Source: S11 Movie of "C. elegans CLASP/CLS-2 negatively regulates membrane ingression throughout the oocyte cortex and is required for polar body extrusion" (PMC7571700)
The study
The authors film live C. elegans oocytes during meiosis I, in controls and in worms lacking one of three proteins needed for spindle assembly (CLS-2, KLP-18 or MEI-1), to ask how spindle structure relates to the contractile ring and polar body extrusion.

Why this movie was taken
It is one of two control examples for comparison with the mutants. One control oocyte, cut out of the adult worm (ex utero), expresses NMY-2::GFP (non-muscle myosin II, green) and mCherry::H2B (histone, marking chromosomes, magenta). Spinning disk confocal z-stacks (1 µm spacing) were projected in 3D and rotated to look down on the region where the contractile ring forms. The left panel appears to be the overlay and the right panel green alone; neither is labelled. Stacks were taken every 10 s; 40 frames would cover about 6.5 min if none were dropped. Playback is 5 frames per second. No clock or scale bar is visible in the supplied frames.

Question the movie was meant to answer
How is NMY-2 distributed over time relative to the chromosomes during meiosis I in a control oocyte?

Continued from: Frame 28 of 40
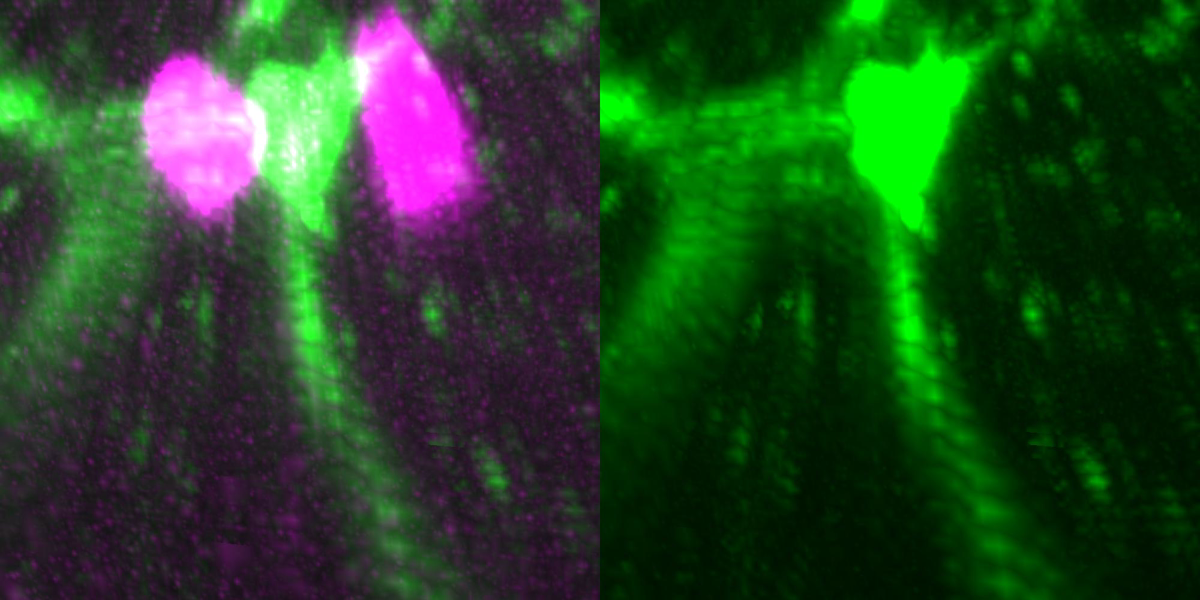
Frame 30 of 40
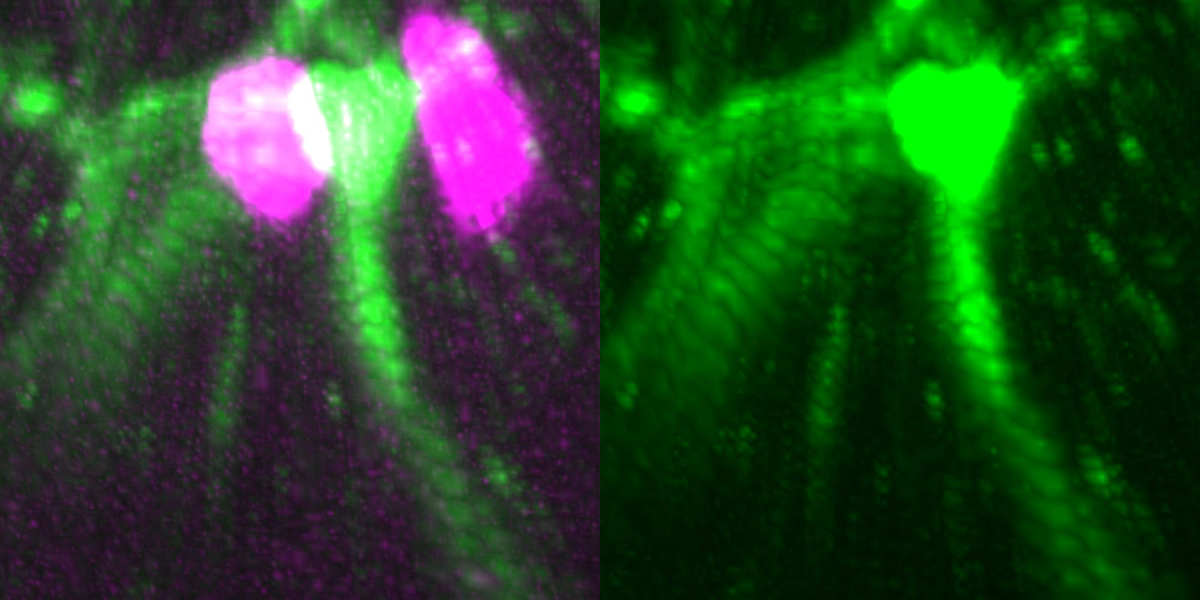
The oocyte keeps its two homolog sets apart with the myosin mass between them, but their separation has stopped growing. Over 20 s the distance between the H2B sets stays nearly constant, even slightly shorter. Anaphase elongation may be ending, or rotation may have made the previous increase look larger than it was. Both sets and the wedge shift together toward the farther set's side, as expected if they remain mechanically linked, though whole-oocyte rotation would do the same.

NMY-2 in the wedge loses its jagged tip within 10 s and becomes shorter and blunter, which fits continued compaction of a ring remnant around the midzone. Its overlap with the nearer set widens late, probably because the viewing angle changes; severing remains unproven.

The central cable thickens and brightens where it meets the wedge, while the broad band beside the nearer set divides into two. Contractile cortex therefore still connects to the ring site, probably along folds under tension rather than in a uniformly relaxing cortex.

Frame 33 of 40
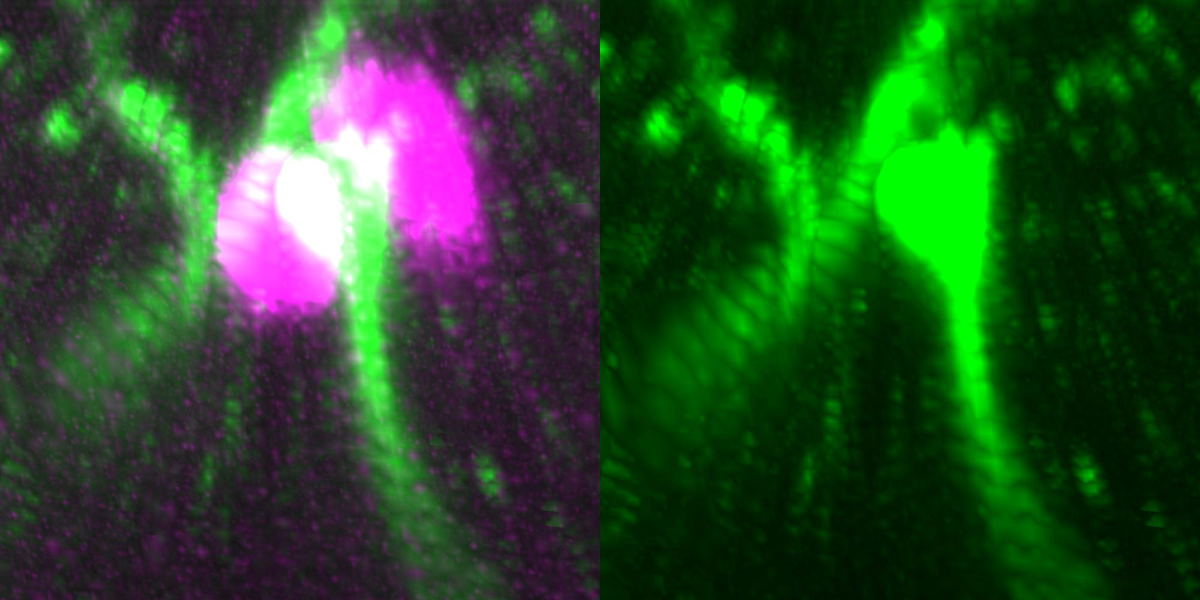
The oocyte still has two homolog sets flanking the myosin mass, but their axis is turning in this view. Over 30 s the projected distance between the H2B sets falls by roughly a third, and in the last 10 s their line becomes steeper as the nearer set shifts along the central cable. Homologs are unlikely to be rejoining this late in anaphase, so spindle or whole-oocyte rotation fits better, although some compression is possible. This weakens the two-thirds elongation I inferred at frame 28.

NMY-2 changes from a wedge to a rounder, pear-shaped mass that overlaps both sets again, probably in projection. It stays joined to the central cable, which straightens as the complex moves.

Beside the nearer set, diffuse cortical myosin sharpens into a beaded, curved cable, while a band beyond the mass thickens and brightens, leaving a small dark gap. These probably mark folds still contracting around the ring site. The gap is not clearly a reopened ring, and severing remains unproven.

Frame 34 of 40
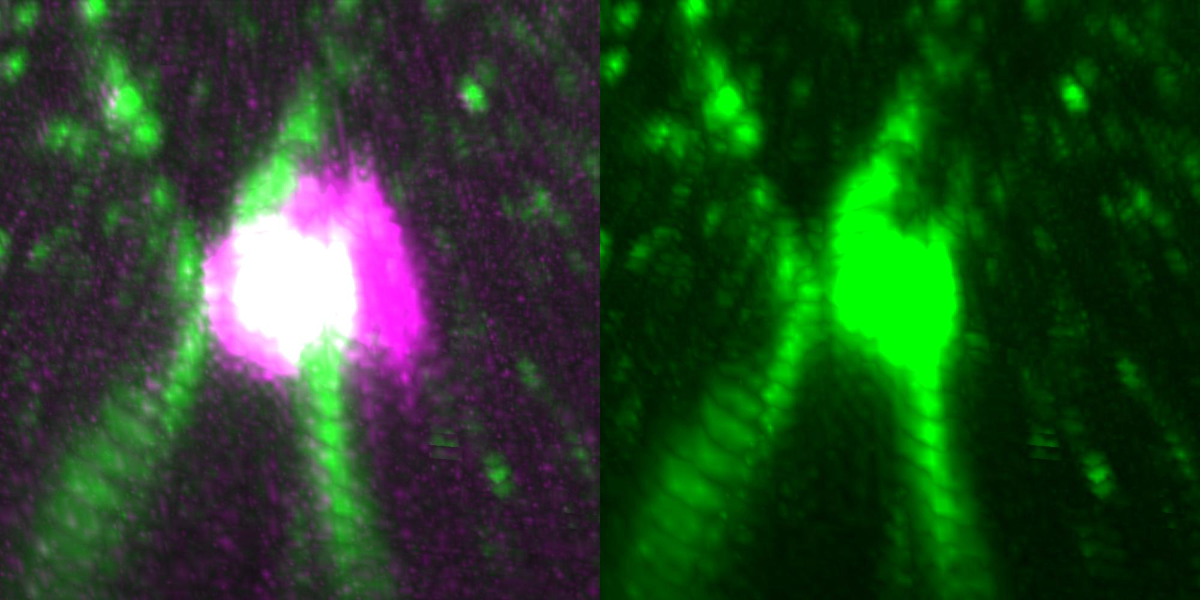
The oocyte's two homolog sets and ring myosin move abruptly together, by most of a set's width in 10 s, hiding the gap between the sets. Neighbouring cortical puncta move much less, so the complex is shifting relative to the cortex rather than drifting with the oocyte. It moves back toward where the chromosomes lay before the ring constricted. In membrane-labelled control oocytes from this study, both sets are drawn inward with the furrow and later return to the surface as it opens. A similar return is probably beginning here, although this view does not show depth. The farther H2B set shifts more than the nearer one, so their projected distance falls by about another third and their line becomes less steep, reversing the steepening I noted at frame 33. The complex is therefore probably tipping as it moves; homologs rejoining is unlikely.

NMY-2 now overlaps most of the nearer set, becoming blockier as the band beyond it merges with the mass. The small dark gap becomes a shallow notch, which supports a space between folds rather than a reopened ring, though saturation hides detail.

The central cable stays attached and straightens. The curved cable beside the nearer set breaks into puncta at one end, while its other end sharpens into a thick band, probably cortex under uneven tension. Severing remains unproven.

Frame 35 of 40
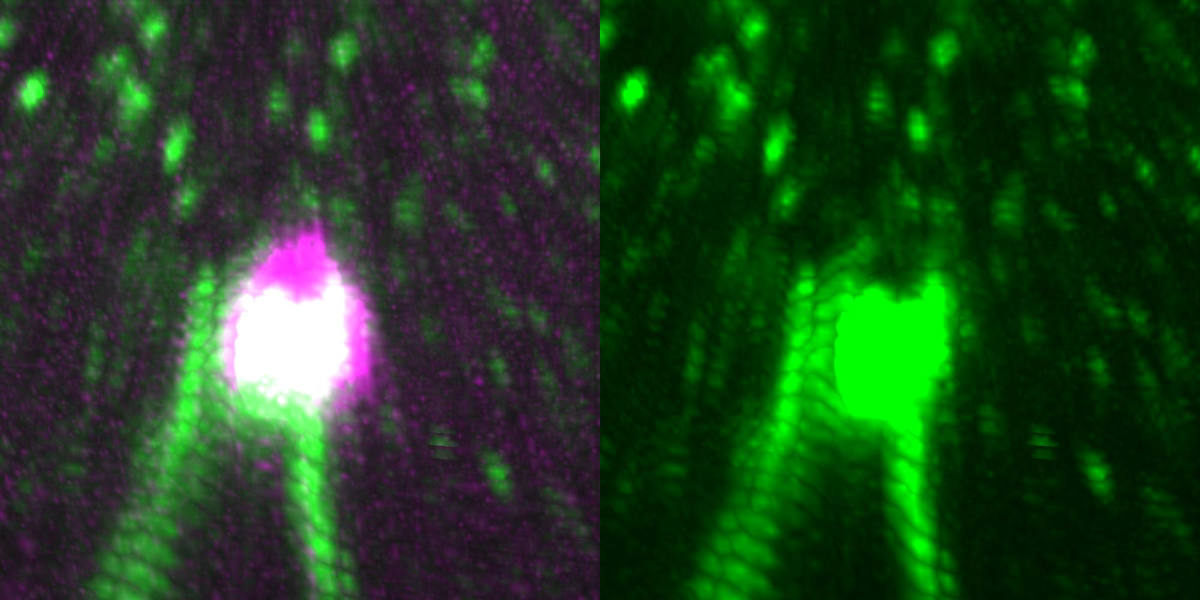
The oocyte's two homolog sets now line up almost one behind the other, so they read as a single H2B mass wrapped in ring myosin. In this 10 s step the broad exposed part of the farther set collapses to a thin rim, and the whole H2B outline narrows by about a third. The complex also keeps moving back the way it went in the previous step, about half as far, while some cortical puncta nearby barely move, so whole-oocyte rotation is less likely to explain everything. An ingressed furrow returning toward the surface, with the polar body or spindle tipping as it goes, fits better than homologs rejoining. If the view is now close to the spindle axis, an open ring should show a central hole. None is visible, although saturation could hide one, and severing remains unproven.

The band beyond the mass fades to a faint meshwork and puncta appear in the cortex there, while the curved cable lengthens, straightens and shifts toward the central cable, with weak myosin filling the space beside the ring. In side views of other control oocytes from this study, myosin lines along cortical folds give way to puncta as the oocyte rounds up again. Folds may therefore be opening on that side of the ring, while the two remaining cables still mark folds on the other.

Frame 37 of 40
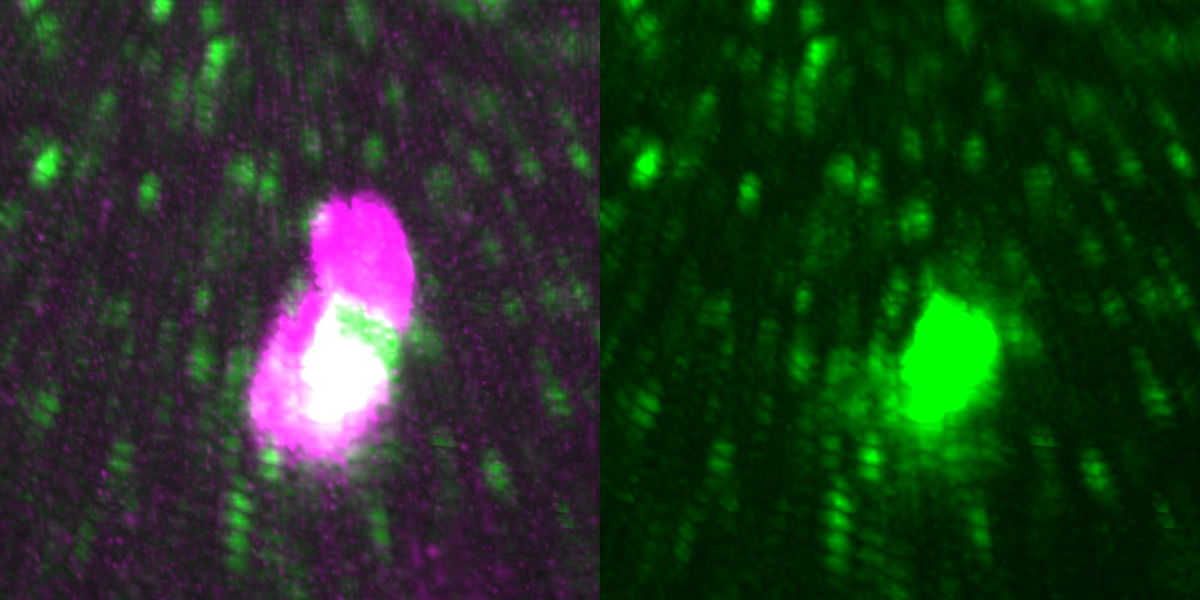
The oocyte is dismantling the contractile cables around the ring site while the ring's own myosin persists. The central cable loses roughly half its brightness in the first 10 s; the other cable fades mainly in the second 10 s, and by the end only short beaded remnants and puncta remain. Puncta elsewhere in the cortex stay visible, so bleaching or a general loss of focus is unlikely. Falling RhoA activity and opening folds probably explain the loss, although rotation could carry some folds out of view. The chromosomes and ring myosin now sit about where they did before the ring constricted. Together with the loss of the cables, this fits an ingression that has relaxed and let the complex return, as in membrane-labelled control oocytes from this study.

The two homolog sets become distinguishable again: the H2B mass first lengthens obliquely, then resolves into two lobes with a thin NMY-2 band between them. This return supports tilting rather than rejoining at frames 34-35. NMY-2 loses its notch and horn and becomes a smaller, smoother mass, mostly over the nearer set, as expected for a compacting ring remnant seen obliquely. It shows no opening, but saturation could hide one, and severing remains unproven.

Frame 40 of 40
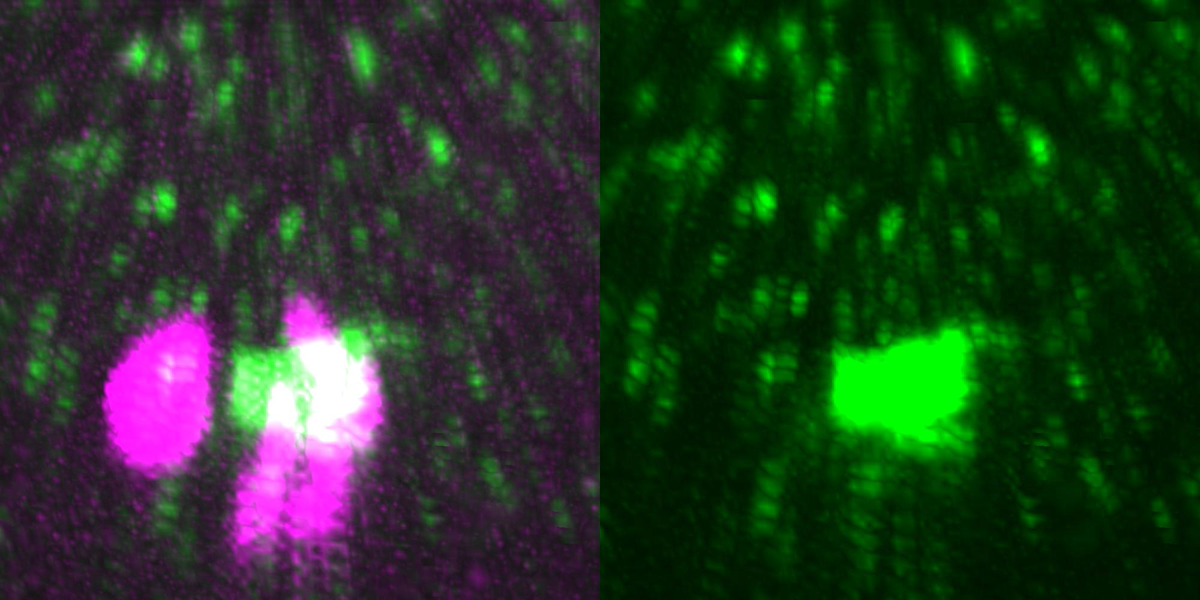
The oocyte ends the movie with its two homolog sets clearly apart and the contractile ring's myosin still concentrated at one of them. The largely myosin-free H2B set swings roughly a quarter-turn around the other, mostly in the first 10 s, while trackable cortical puncta shift much less and the other way. The gap then opens and widens. In a membrane-labelled control oocyte from this study, the two sets similarly come to lie side by side as the furrow opens, so the wider gap need not mean more anaphase movement. Which set is being expelled remains uncertain: in side views of two other control oocytes from this study, the myosin remnant stays with the outer set, so the myosin-associated set may be the polar body's. A polar body tipping on a narrow connection or whole-spindle rotation could both give this swing.

NMY-2 becomes a broader block that finally extends into the gap. This fits a persistent ring remnant beside the midzone better than myosin bound to chromosomes. The myosin-associated H2B stretches into two streaks with abrupt breaks, probably a projection artefact rather than chromosome splitting.

Cables have not re-formed; scattered cortical puncta remain. No opening is visible in the NMY-2 mass, but saturation and missing membrane labelling leave closure and polar body severing unproven.

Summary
A *C. elegans* oocyte sheds one set of homologs by closing an actomyosin ring between the two sets over a cortex-docked spindle. Times assume 10 s per frame with none dropped. From 0 to about 1:50, NMY-2 forms short-lived patches around a myosin-poor zone over one H2B mass. Between about 1:50 and 2:30 (frames 12-16), myosin builds along that zone's border, first as an arc and then as an annulus; RhoA probably directs this. In other control oocytes the ring forms early in anaphase B (PMC10569601). The opening becomes a slit by 2:50 (frame 18) and a notch by 3:30 (frame 22), when two H2B sets become distinct. The last visible opening disappears near 4:10 (frame 26). NMY-2 then persists as a compact mass between or over the sets, while cables join it until about 5:50. Between about 5:10 and 5:50 (frames 32-36) the sets and ring myosin move quickly back to about where the chromosomes lay before constriction, and by 6:00 (frame 37) the cables are mostly gone; probably an ingression relaxes. The sets' changing alignment probably reflects tilting. By 6:30 they are clearly apart, but severing is not shown.

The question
The movie answers this partly. NMY-2 begins in cortical patches flanking the chromosomes and is sparse over them (frames 1-9). It then concentrates into a lopsided rim (frames 12-14), a continuous annulus (frame 16) and a narrowing ring (frames 18-22). Once two H2B sets are visible, NMY-2 spans the gap between them (frames 22, 26 and 28) and remains there or over one set to the end (frames 37-40). This sequence is clear. Anaphase onset, the depth of the ring relative to each set, and whether it seals are not: projection overlays different depths, NMY-2 saturates, and no membrane or spindle is labelled. One oocyte cannot show how variable the pattern is.

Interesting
1. Myosin cables run into the ring, especially in frames 18-35, then fade within about 20 s as the whole complex moves back. They are probably cortical folds: in other controls of this study, membrane folds deepen as both sets are drawn inward and then open as the sets return, and myosin lines between surface bulges give way to puncta. I am confident of the cables and of the return movement, less so of their link, because depth is not visible here. A membrane marker in the same oocyte would reveal folds, and laser cutting would test for tension.

2. The ring assembles unevenly: one side forms a heavy arc by frame 13, before the opposite flank fills in. Spindle tilt or uneven RhoA activity could bias recruitment. The asymmetry is fairly clear, but its cause is a guess. Imaging a RhoA biosensor with tubulin across many oocytes, using unsaturated stacks, would test this.

3. Late on, the largely myosin-free H2B set swings around the myosin-associated set, much farther than trackable puncta shift (frames 37-40). It is tempting to call the free set the polar body, but in two other controls of this study the myosin remnant stays with the outer set, so the reverse may hold. The swing is clear; its cause and the sets' identities are not. Membrane and midzone markers would identify the polar body, and photobleaching a cytoplasmic marker would test whether it remains connected.

